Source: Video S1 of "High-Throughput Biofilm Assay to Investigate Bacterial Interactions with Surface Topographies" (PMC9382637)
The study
The authors make a library of PDMS (silicone) surfaces carrying square recessed wells of different side lengths and spacings, some in the size range of breast implant textures, and measure how Escherichia coli interacts with them using a microplate assay and microscopy.

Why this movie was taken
It follows one pattern of the library, S10 D5, in real time. The wells are 10 µm on a side, 10 µm deep and 5 µm apart, so the pattern repeats every 15 µm. The patterned surface faces down, in LB medium. The cells are E. coli RP437/pRSH103, which make red fluorescent protein, shown here in grey; single cells are about 2-3 µm long. There is one panel. The clock at top left (h:min:s) runs from 00:01:00 to 04:00:00 over 240 frames, about 1 min apart. There is no scale bar. The text speaks of real-time confocal microscopy, but the methods mention fluorescence microscopy for upside-down samples, so the exact microscope is unsure.

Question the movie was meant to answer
Where on the patterned surface are bacteria found over 4 h, and how do their number and arrangement change, if at all?

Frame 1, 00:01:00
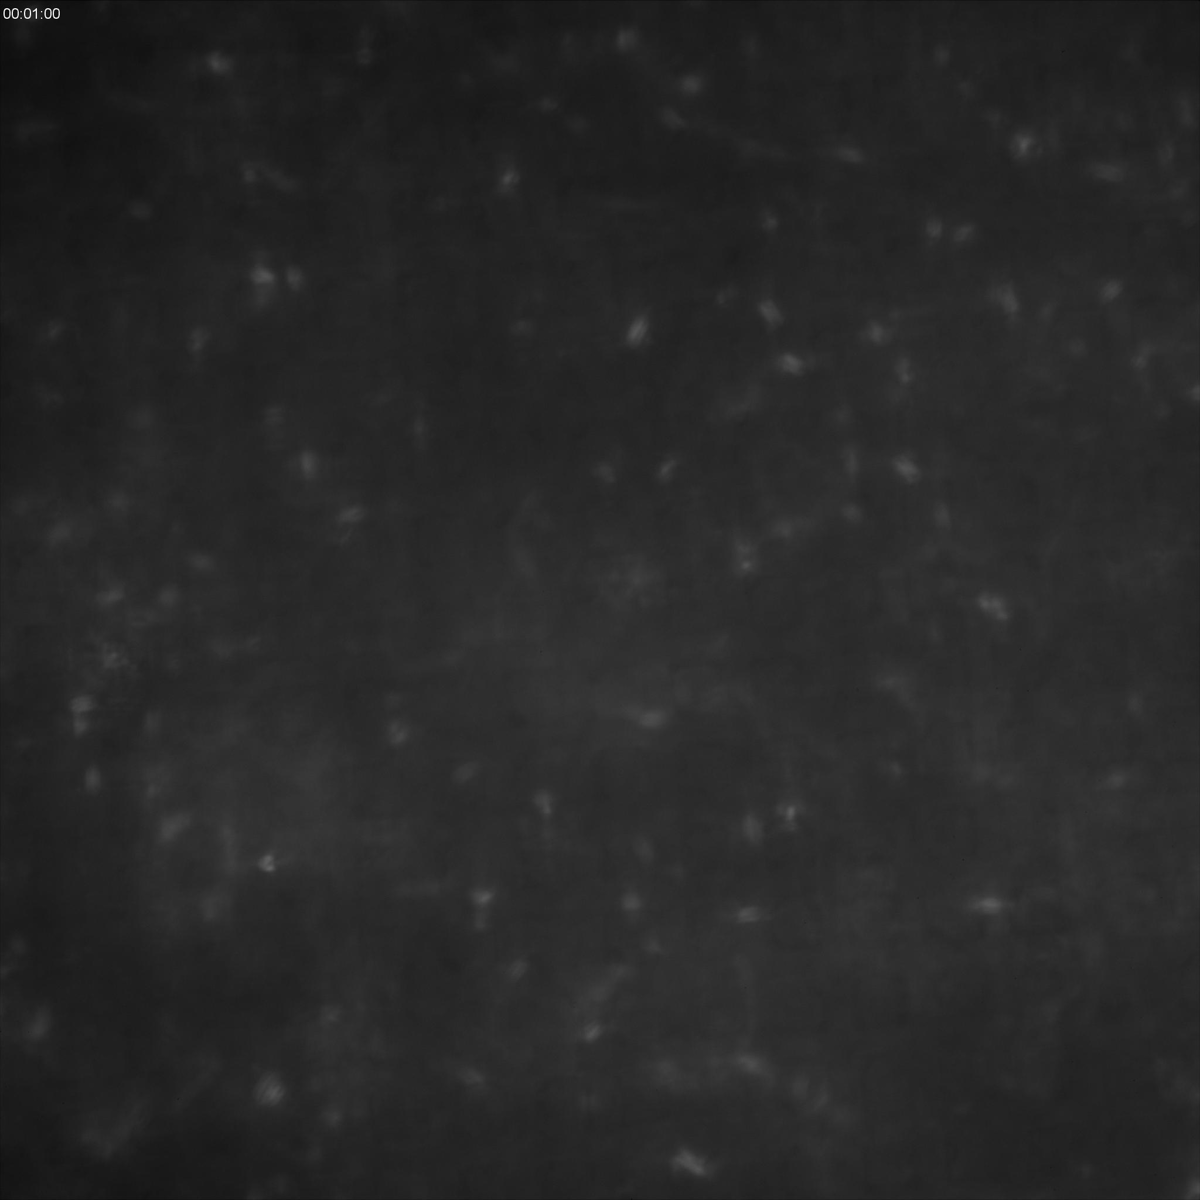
The system is a population of *E. coli* RP437 meeting a silicone surface cut into 10 µm wells, each only three to five cell lengths wide, separated by 5 µm ridges. RP437 is known as a motile, chemotactic strain that swims with rotating flagella. Because the pattern faces down, settling cannot load the wells, so cells must probably swim or drift up to the surface. In other work, *E. coli* first touches a surface reversibly, then holds on more firmly with fimbriae and other adhesins, and grows into clusters if nutrients last, as LB should allow. The experiment asks whether cells favour wells or ridges, and whether arrival and division outpace departure over 4 h.

At 1 min the population is sparse and mostly solitary: several dozen RFP-bearing cells lie scattered with varied orientations, and there are no microcolonies. A few paired spots could be dividing cells or chance neighbours. Sharper cells beside blurred ones suggest that bacteria occupy several depths, in wells, on ridges or in the medium. The PDMS is unlabelled and the cells do not trace a 15 µm lattice, so I cannot yet assign them to wells or ridges, and one frame cannot separate attached cells from swimmers.

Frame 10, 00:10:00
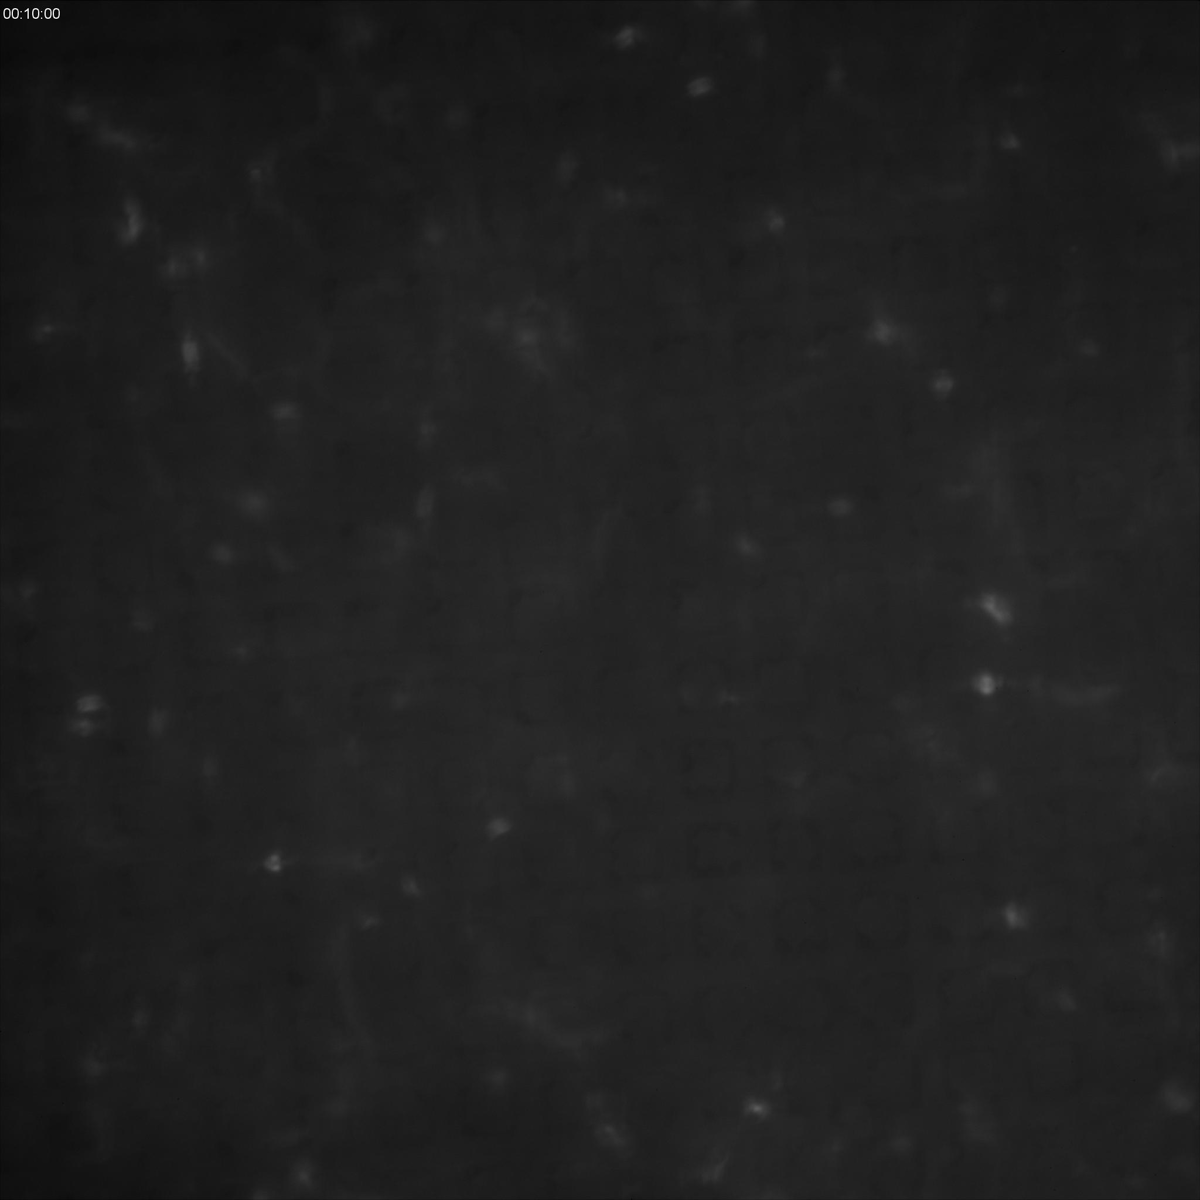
The population is sorting into a few cells that hold on to the silicone and many that only visit, as expected from early, mostly reversible adhesion. A two-spot pair and several single cells stay put throughout. Another arrives beside one of these by 3 min and is still there at 10 min, while one cell keeps its place for about 7 min and then vanishes, probably by detaching. Most other positions turn over within a minute or so, and curved streaks are probably motile cells swimming during the exposure; curved paths are typical of *E. coli* near a surface.

Fewer cells are visible and the background haze has weakened, so departure may outpace arrival, although bleaching or a focus change could contribute. The lasting pair remains two spots, with no visible division or cluster growth.

Correcting my first note, faint square well outlines are now detectable in places, but too weak to show whether the residents prefer wells or ridges.

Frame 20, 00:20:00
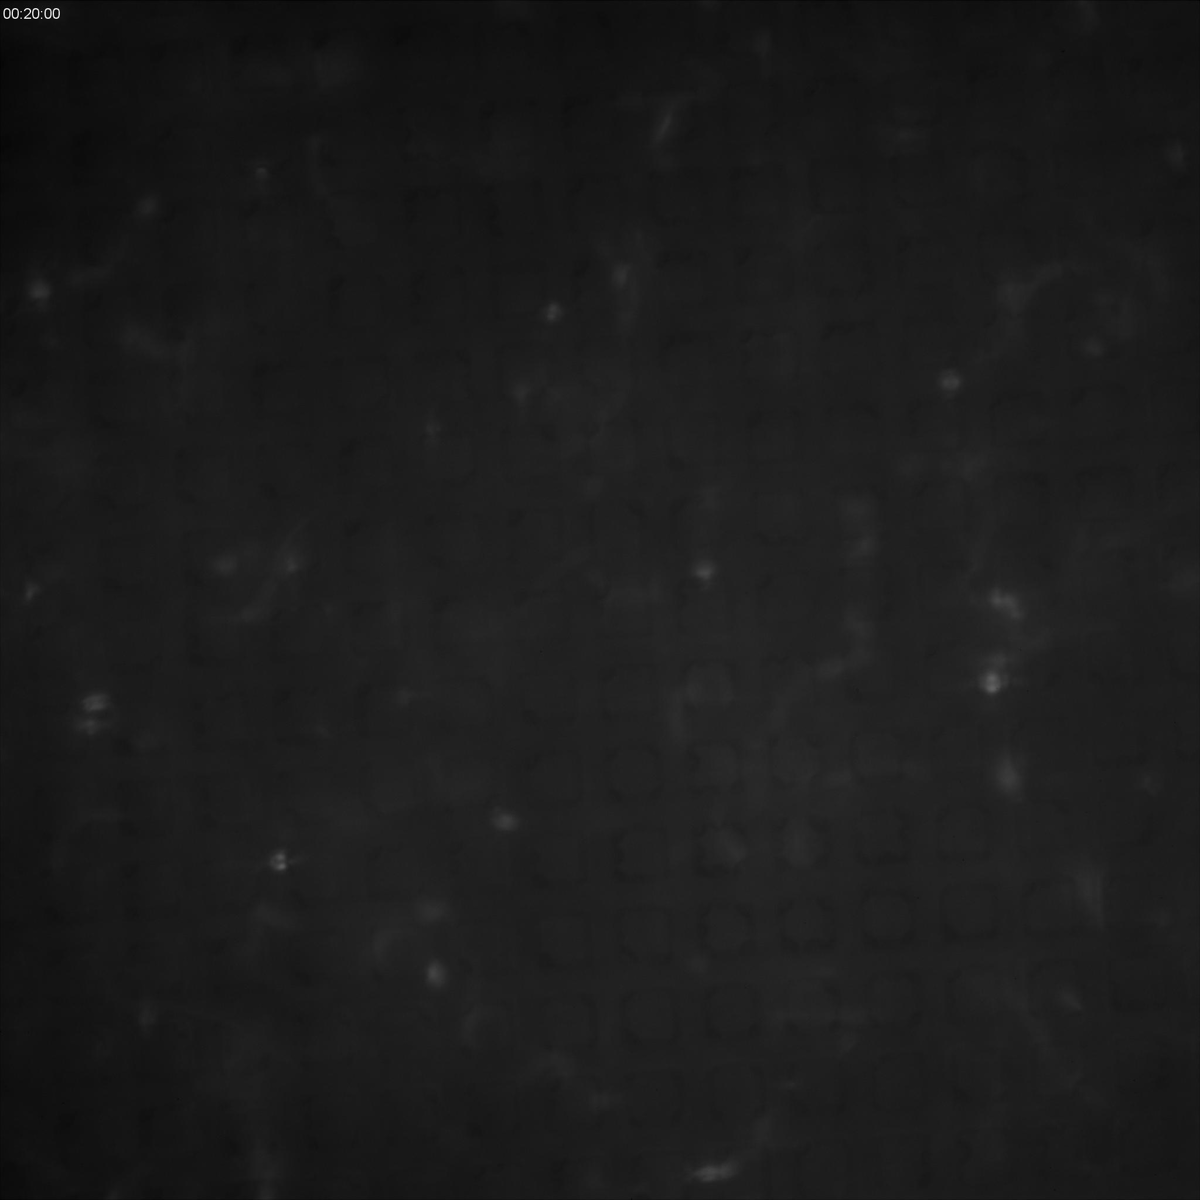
The population is still exchanging loose visitors around a small core of attached cells, and more of the settled cells leave than hold on. The two-spot pair and several single cells keep their relative positions through a small shared drift, so they are probably anchored to the silicone. One resident or small group stays put but keeps changing outline and angle, perhaps pivoting on a partial attachment while its flagella still turn, or being joined briefly by neighbours.

Other cells that held for minutes are gone by about 15 to 18 min, while two newcomers, seen from about 17 and 18 min, remain at 20 min. This mix fits adhesion that is still largely reversible. Curved streaks indicate continued swimming. The pair is still two spots, and no residents have built a cluster.

The well outlines are now clearer, probably through better focus on the pattern. Against them, the cells that have held for at least 8 min, about a dozen, all lie on ridges or at a rim and none inside a well, although wells cover nearly half the area. Two adjacent wells hold a faint haze at 20 min, whose source is unclear.

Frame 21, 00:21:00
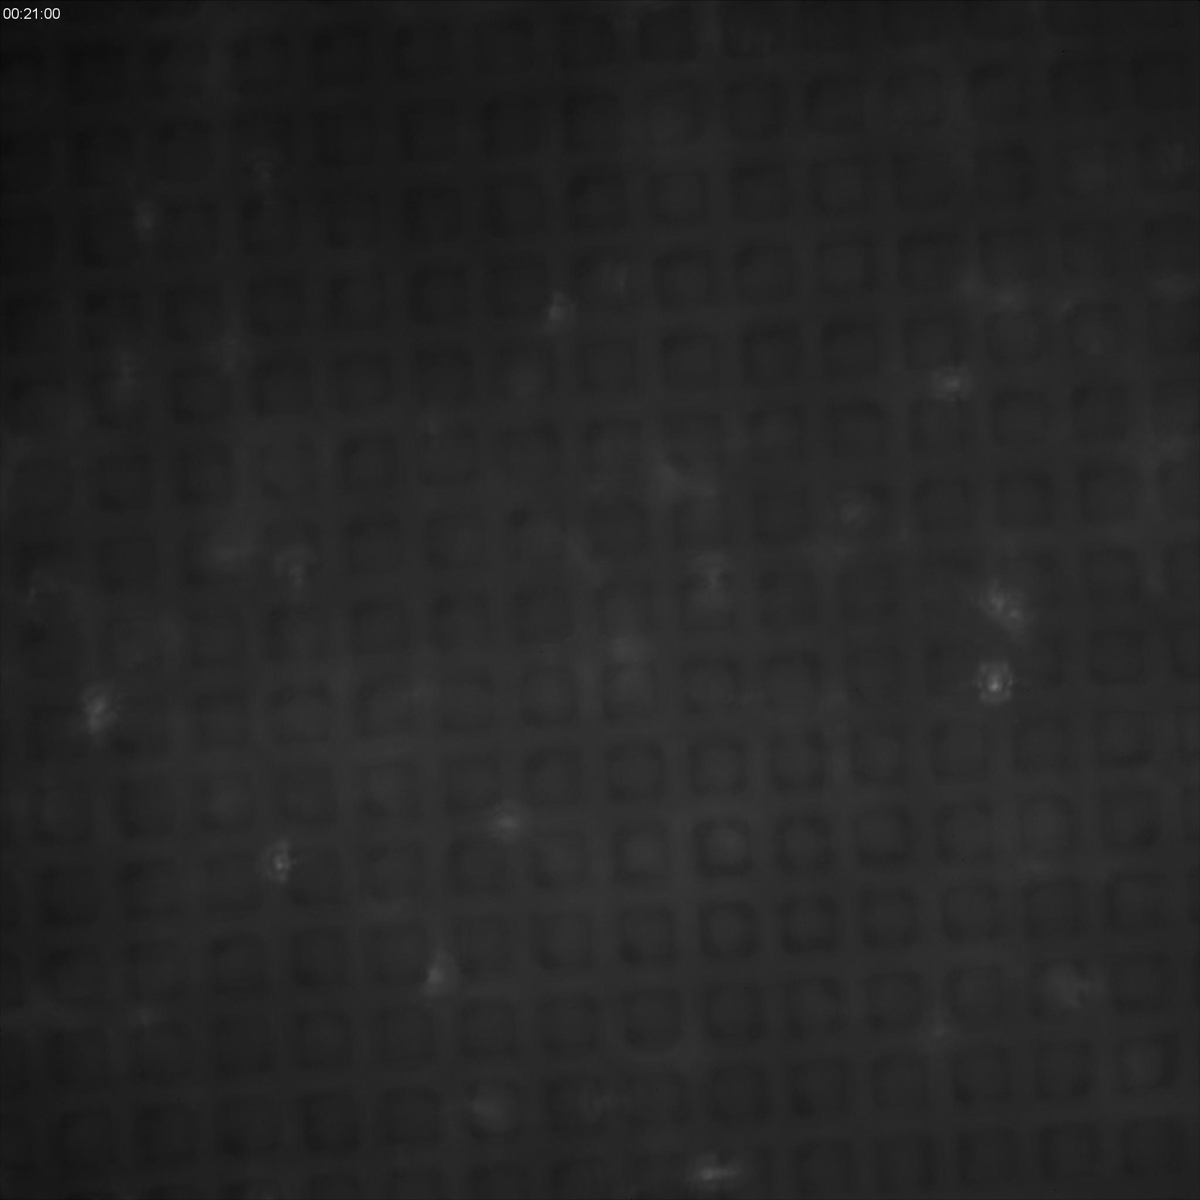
The attached core has stayed in place, and most of it appears to sit on the ridges rather than in the wells. About ten residents, including the lasting pair, keep their positions from 20 min, although a focus shift spreads them into blurred or ringed spots, so lost sharpness or dimmer signal should not be read as detachment. The same shift reveals the whole lattice: most residents fall between the square wells or at their edges, and few lie clearly inside one.

Ridge tops are probably the first silicone a swimmer meets when it approaches from below, whereas reaching a well floor means swimming another 10 µm upward. Air trapped in the hydrophobic wells could also keep cells out, but nothing here reports it. Defocus makes the exact ridge or rim position uncertain, and the sample is small.

The full lattice supports the ridge bias I saw at 20 min. The haze in two wells is weak evidence for deep cells, since many wells share a faint central glow. No cluster has formed.

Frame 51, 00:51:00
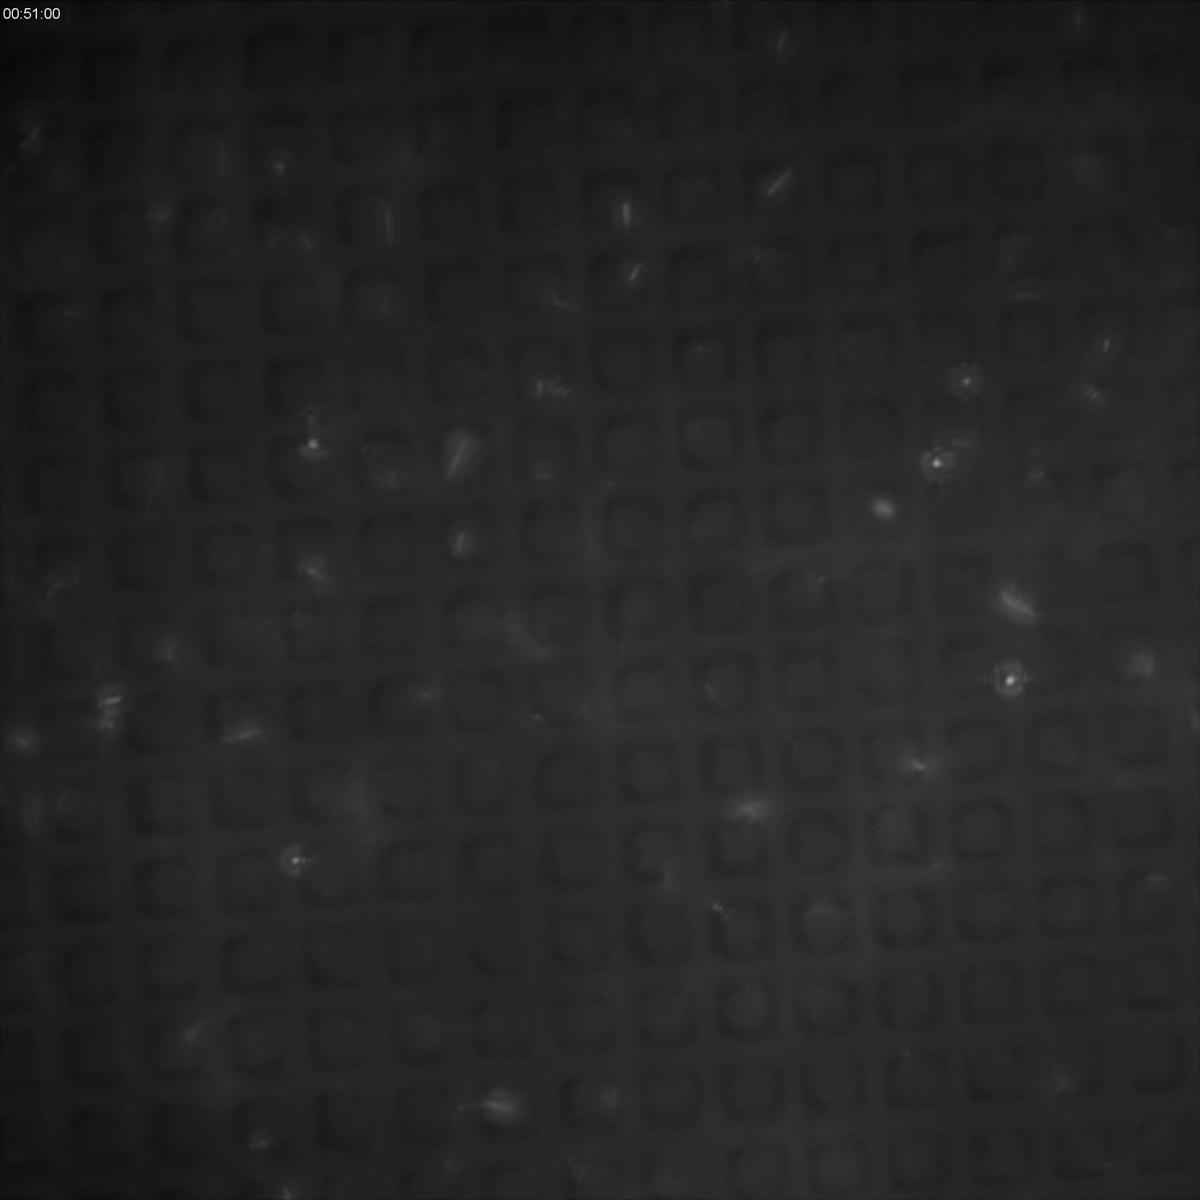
The attached population is slowly gaining cells, although the clearest jump in visible cells is a change of view. Sharp cells roughly double between 40 and 41 min, exactly when the focus shifts again, so that step is not recruitment. After it, with focus steady, the number still climbs by about half to 51 min, so recruitment does seem to exceed loss. One cell settles by about 36 min and another by about 46 min, and both remain at 51 min; others are visible only at 51 min and may be visitors.

At least five older residents keep their relative positions for 30 min, consistent with firm attachment, while a few others disappear. The resident that changes outline does so again while staying put, still compatible with partial tethering or brief neighbours.

Long-held cells still lie on ridges or at rims, but the 36 min settler and more than half of the new holders overlie wells, so the early ridge bias does not extend to newcomers; their depth is unknown. No residents have built a microcolony, so growth is probably slow or daughters leave, and arrival more likely explains the gain.

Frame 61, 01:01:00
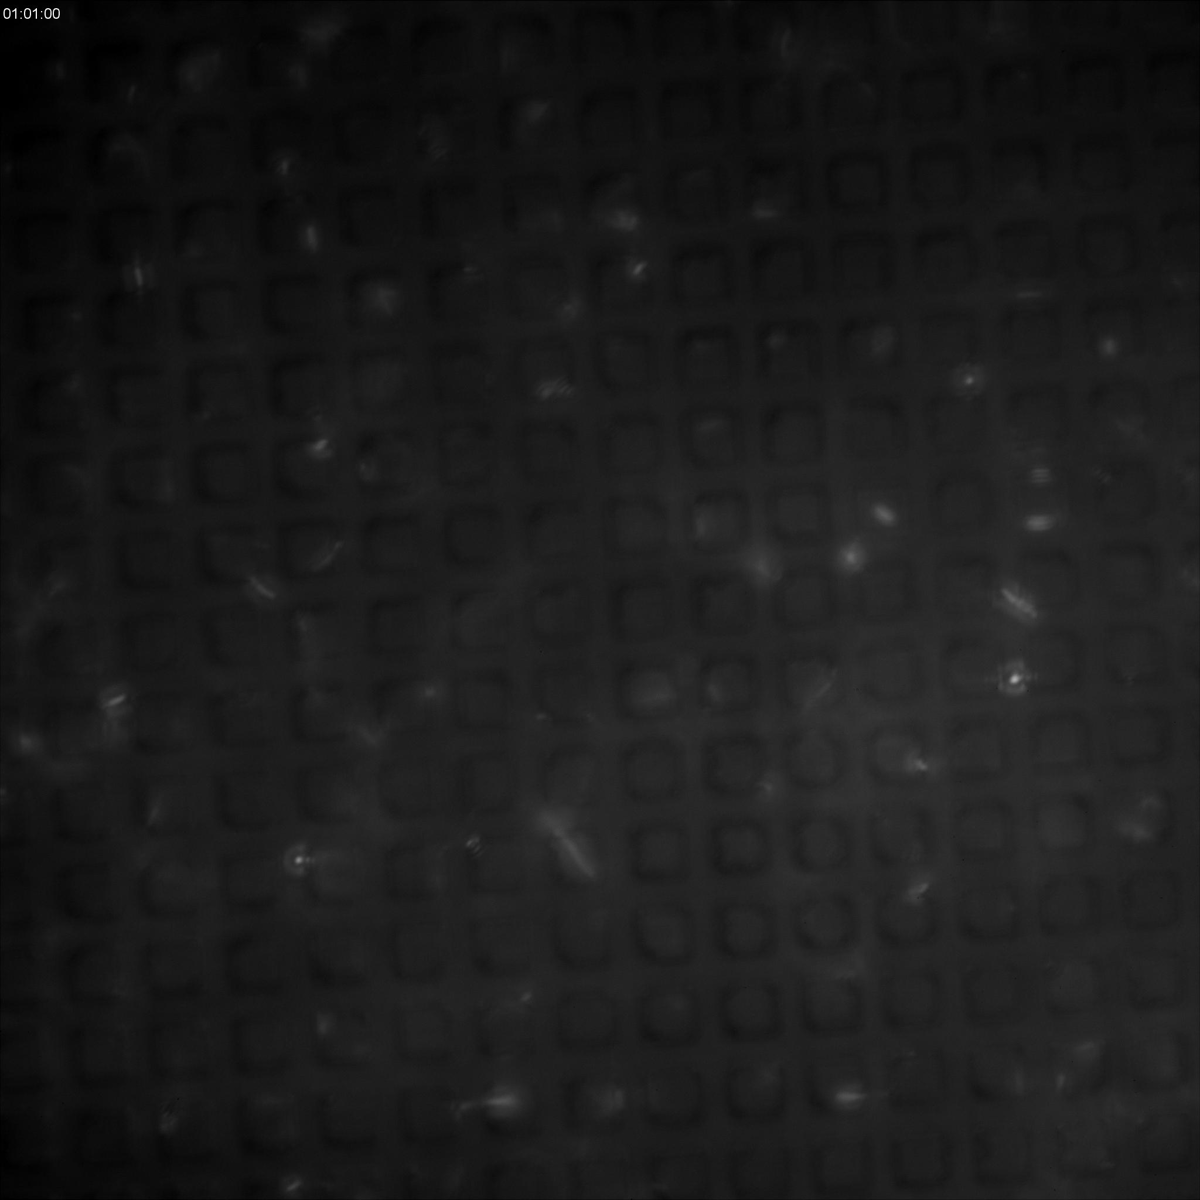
The surface population stays in dynamic exchange: a durable core of attached cells persists while short-stay cells come and go, so the net gain suggested at 51 min is not clearly continuing. About a dozen residents keep their relative positions. One newcomer settles by 53 min near a ridge crossing and remains through 61 min, while another, fainter cell holds a ridge site from 58 min. Against these gains, a bright cell beside a well is gone by 53 min, and a visitor joins a resident around 58 to 59 min but is absent at 61 min.

One elongated resident swings to a flatter angle at 53 to 54 min, then back, which supports partial tethering. Elsewhere, a body or streak nearly one pattern repeat long appears at 59 and 61 min at different angles. It could be a loosely held filament or chain, or swimming cells blurred during exposure.

Cells occur on ridges and over wells, and no resident has founded a microcolony. Brief contacts can resemble early clustering, so adjacency alone does not show division.

